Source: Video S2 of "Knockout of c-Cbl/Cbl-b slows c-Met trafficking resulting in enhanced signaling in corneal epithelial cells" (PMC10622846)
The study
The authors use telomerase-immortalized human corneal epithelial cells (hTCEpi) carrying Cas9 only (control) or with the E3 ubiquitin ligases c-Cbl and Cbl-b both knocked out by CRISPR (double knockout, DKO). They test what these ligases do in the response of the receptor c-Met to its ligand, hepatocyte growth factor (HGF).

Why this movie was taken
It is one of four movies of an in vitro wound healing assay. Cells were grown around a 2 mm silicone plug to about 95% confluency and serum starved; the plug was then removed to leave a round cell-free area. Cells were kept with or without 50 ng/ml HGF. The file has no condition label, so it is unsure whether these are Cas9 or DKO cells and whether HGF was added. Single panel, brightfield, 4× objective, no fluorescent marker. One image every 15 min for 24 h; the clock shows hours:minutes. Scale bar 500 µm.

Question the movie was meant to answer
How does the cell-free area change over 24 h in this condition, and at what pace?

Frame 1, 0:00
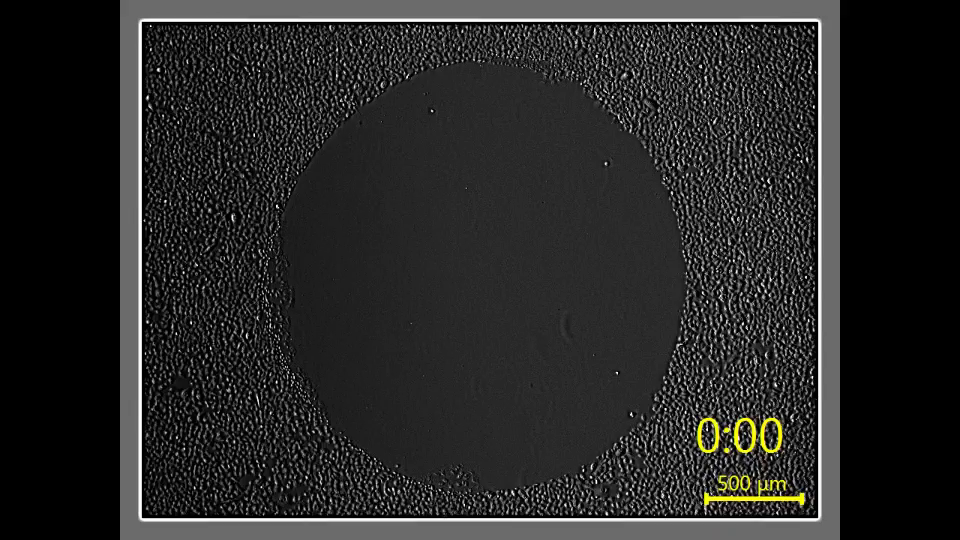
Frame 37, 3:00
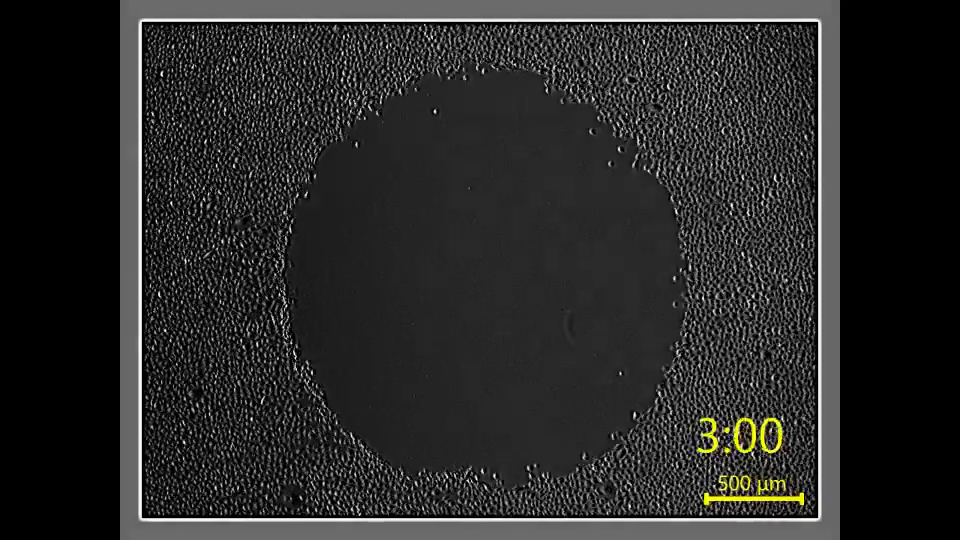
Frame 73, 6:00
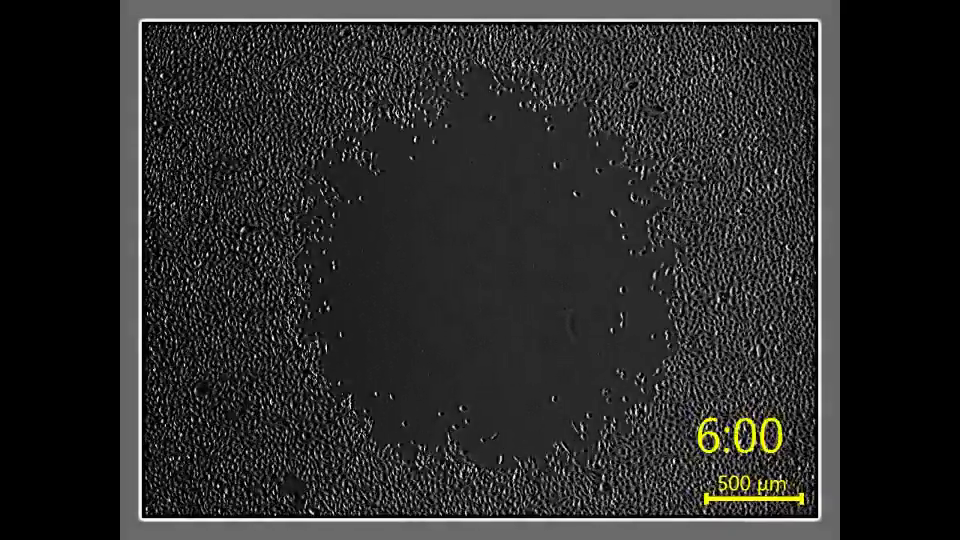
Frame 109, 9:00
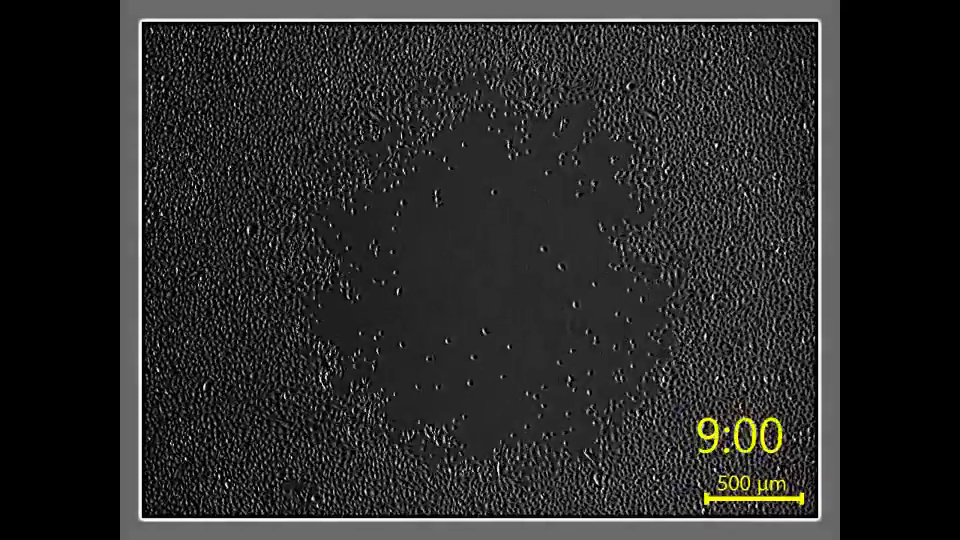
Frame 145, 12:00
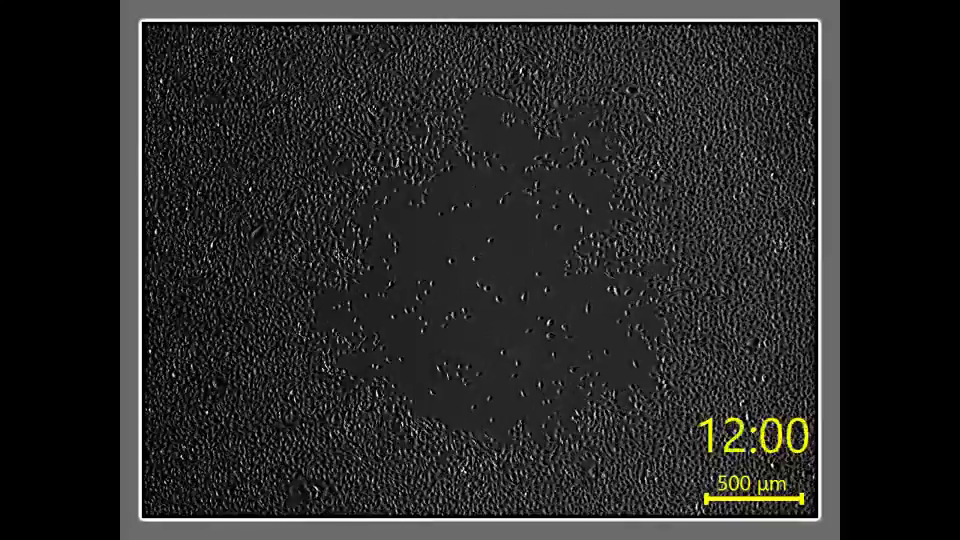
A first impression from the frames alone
During the lag the wound edge tightens into a smooth, continuous high-relief rim, which breaks up as the first cells detach. Seen: at 0:00 the right margin is an ordinary, slightly rough sheet edge. By 1:15 and 2:00 a thin continuous line of strong relief follows it and its curve looks smoother than at the start. At 2:30 the line is nicked, and by 3:00-3:15 it is fragmented where single cells leave. The notes treat the lag as a passive wait and argue against a purse string later on, but do not explain this rim. Inference: edge cells may briefly align along the margin, thicken, or share a contractile actin belt, and scattering may begin when that belt fails. Alternatives are edge cells rounding or heaping up after plug removal, early flat lamellae changing the relief, or a focus change. Area falls only about 3% by 2:00, so any contraction would be weak.

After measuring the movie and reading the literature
A brief bright rim before wound-edge cells leave
After a plug is lifted from a sheet of human corneal cells, the right-hand edge of the wound develops a thin, continuous bright line that lasts an hour or two and fades around the time cells start to crawl out, in all four wounds filmed; what the line is made of cannot be told from these images.

The decisive tests, actin and myosin staining with contractility inhibition, cannot be run on brightfield movies, and the test of whether rim loss releases cells came out against that idea. What remains is a real but unexplained event at the wound edge.

When the plug is lifted, the sheet has a beaded border. On the right flank it becomes a thin continuous line, and the line then fades as cells crawl out. In this movie it brightens from 42 to 78 grey levels by 1:30 while the sheet behind changes from 38 to 45. All four wounds do this, with excess gains of 18-29 and 10 or 11 of 13 sectors positive. Fifteen debris particles in the wounds change only 0.88-1.18 fold while rim relief rises 1.6-2.2 fold, so focus is an unlikely cause.

Much of the original description is weaker. The outline smooths significantly in one of four movies, and not in this one. Area falls only 2.3% by 2:00. The line is measurable on the left flank in two of four wounds and on top or bottom in none, perhaps because the light is oblique.

The authors' layout page identifies this movie as Cas9 without HGF. The rim forms in each of the four conditions filmed, so in these wounds it needed neither HGF nor Cbl. It peaked at 1:30-1:45 in three and at 2:45 in DKO without HGF; one wound each makes that delay uninterpretable.

The likeliest reading is that front-row cells reorganise into a raised free edge, possibly with a shared actomyosin border like the stained cables around plug-made MDCK gaps. Cells recovering from the plug without any cable would look much the same. Nothing here separates the two.

Does rim failure release cells? Judged by protrusions over 40 um, the rim falls first in 14 of 16 sectors here. Judged by 15 um, that drops to 9 of 16, and in S1 and S4 protrusion comes first in 13 and 10 of 16. In no movie do sectors that lose the rim early lose cells early. Brighter sectors tend to hold longer, significantly in one of four, but they also have longer to brighten. The two events coincide; a causal order is not shown.

The wound Results and Discussion do not mention the rim, and Figure 5 samples 0 and then 4 h, skipping it. New here is only its timing in corneal wounds: a repeatable, probably ordinary case of a known kind of border.

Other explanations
1. Passive recovery: edge cells disturbed by the plug re-round, thicken or heap, then flatten, with no shared cable. For: interior texture changes too, the S2 left apron fades, the outline hardly smooths. Against: line continuous across cells rather than beaded. About 0.35.
2. Ruffles or flat lamellae at the margin. For: at a 15 um threshold small protrusions come before the rim falls in 13 of 16 (S1) and 10 of 16 (S4) sectors. Against: no lamella is resolved. About 0.1.
3. Focus drift, compression or shading. For: interior relief rises 18-35% and the signal depends on direction. Against: 15 debris particles change 0.88-1.18 fold while rim relief rises 1.6-2.2 fold; S4 peaks over 1 h later than the others. About 0.15.
4. HGF or Cbl effect. Against: present in all four conditions; peaks 1:45 (Cas9 +HGF), 1:30 (Cas9 -HGF), 1:30 (DKO +HGF), 2:45 (DKO -HGF), one wound each, so the late one cannot be interpreted.
5. Rim failure releases cells. For: brighter sectors protrude later in 4 of 4 movies (rho 0.32-0.62), significant in 1 of 4 (S3), and late sectors have longer to brighten. Against: order reverses with threshold; no local correlation in any movie. About 0.04.

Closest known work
Nearest: PMC4510701 (opened in part). PDMS-plug gaps in MDCK sheets with actin and phospho-myosin cables in all edge cells, strongest at concave edges, beside lamellipodia; purse strings linked to smooth edges, and adult corneal epithelium cited as using them. Same: plug-made gap, concave border. Differs: stained cable, other cells, closure starts at once. Left as new: a timed, transient brightfield rim during the lag in hTCEpi wounds, 4 of 4, with or without HGF or Cbl.
PMC13404738 (opened in part): circular gaps about 1.7 mm wide; supracellular actin bundles in MDCK front cells, none in MEC1.
PMC3167843 (opened in part): damage-free denudation, retraction within minutes, 1-3 h of spreading before migration; no rim found.
PMC3795020 (opened in part): human corneal cells, scratch and non-traumatic wounds; no border cable in the passages read.
PMC5379206 (abstract only): HGF homogenises tension in MDCK islands.

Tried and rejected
Rim breaks before cells leave: held at a 40 um threshold (14, 15, 9 and 10 of 16 sectors in S2, S4, S1, S3) but reversed at 15 um in S1 and S4; dropped. Local timing of rim peak or fall against advance: no correlation. Smoothing: fails in 3 of 4. Whole-perimeter rim: top and bottom 0 of 4, left 2 of 4. Longest bright run along the margin: interior runs sometimes nearly as long. Early area rise (up to 0.7% in S4) may be a segmentation response to texture, so no retraction is claimed. Two scripts failed on array shape and were rerun. Searches for leader-cell and corneal edge-mode papers did not return them.

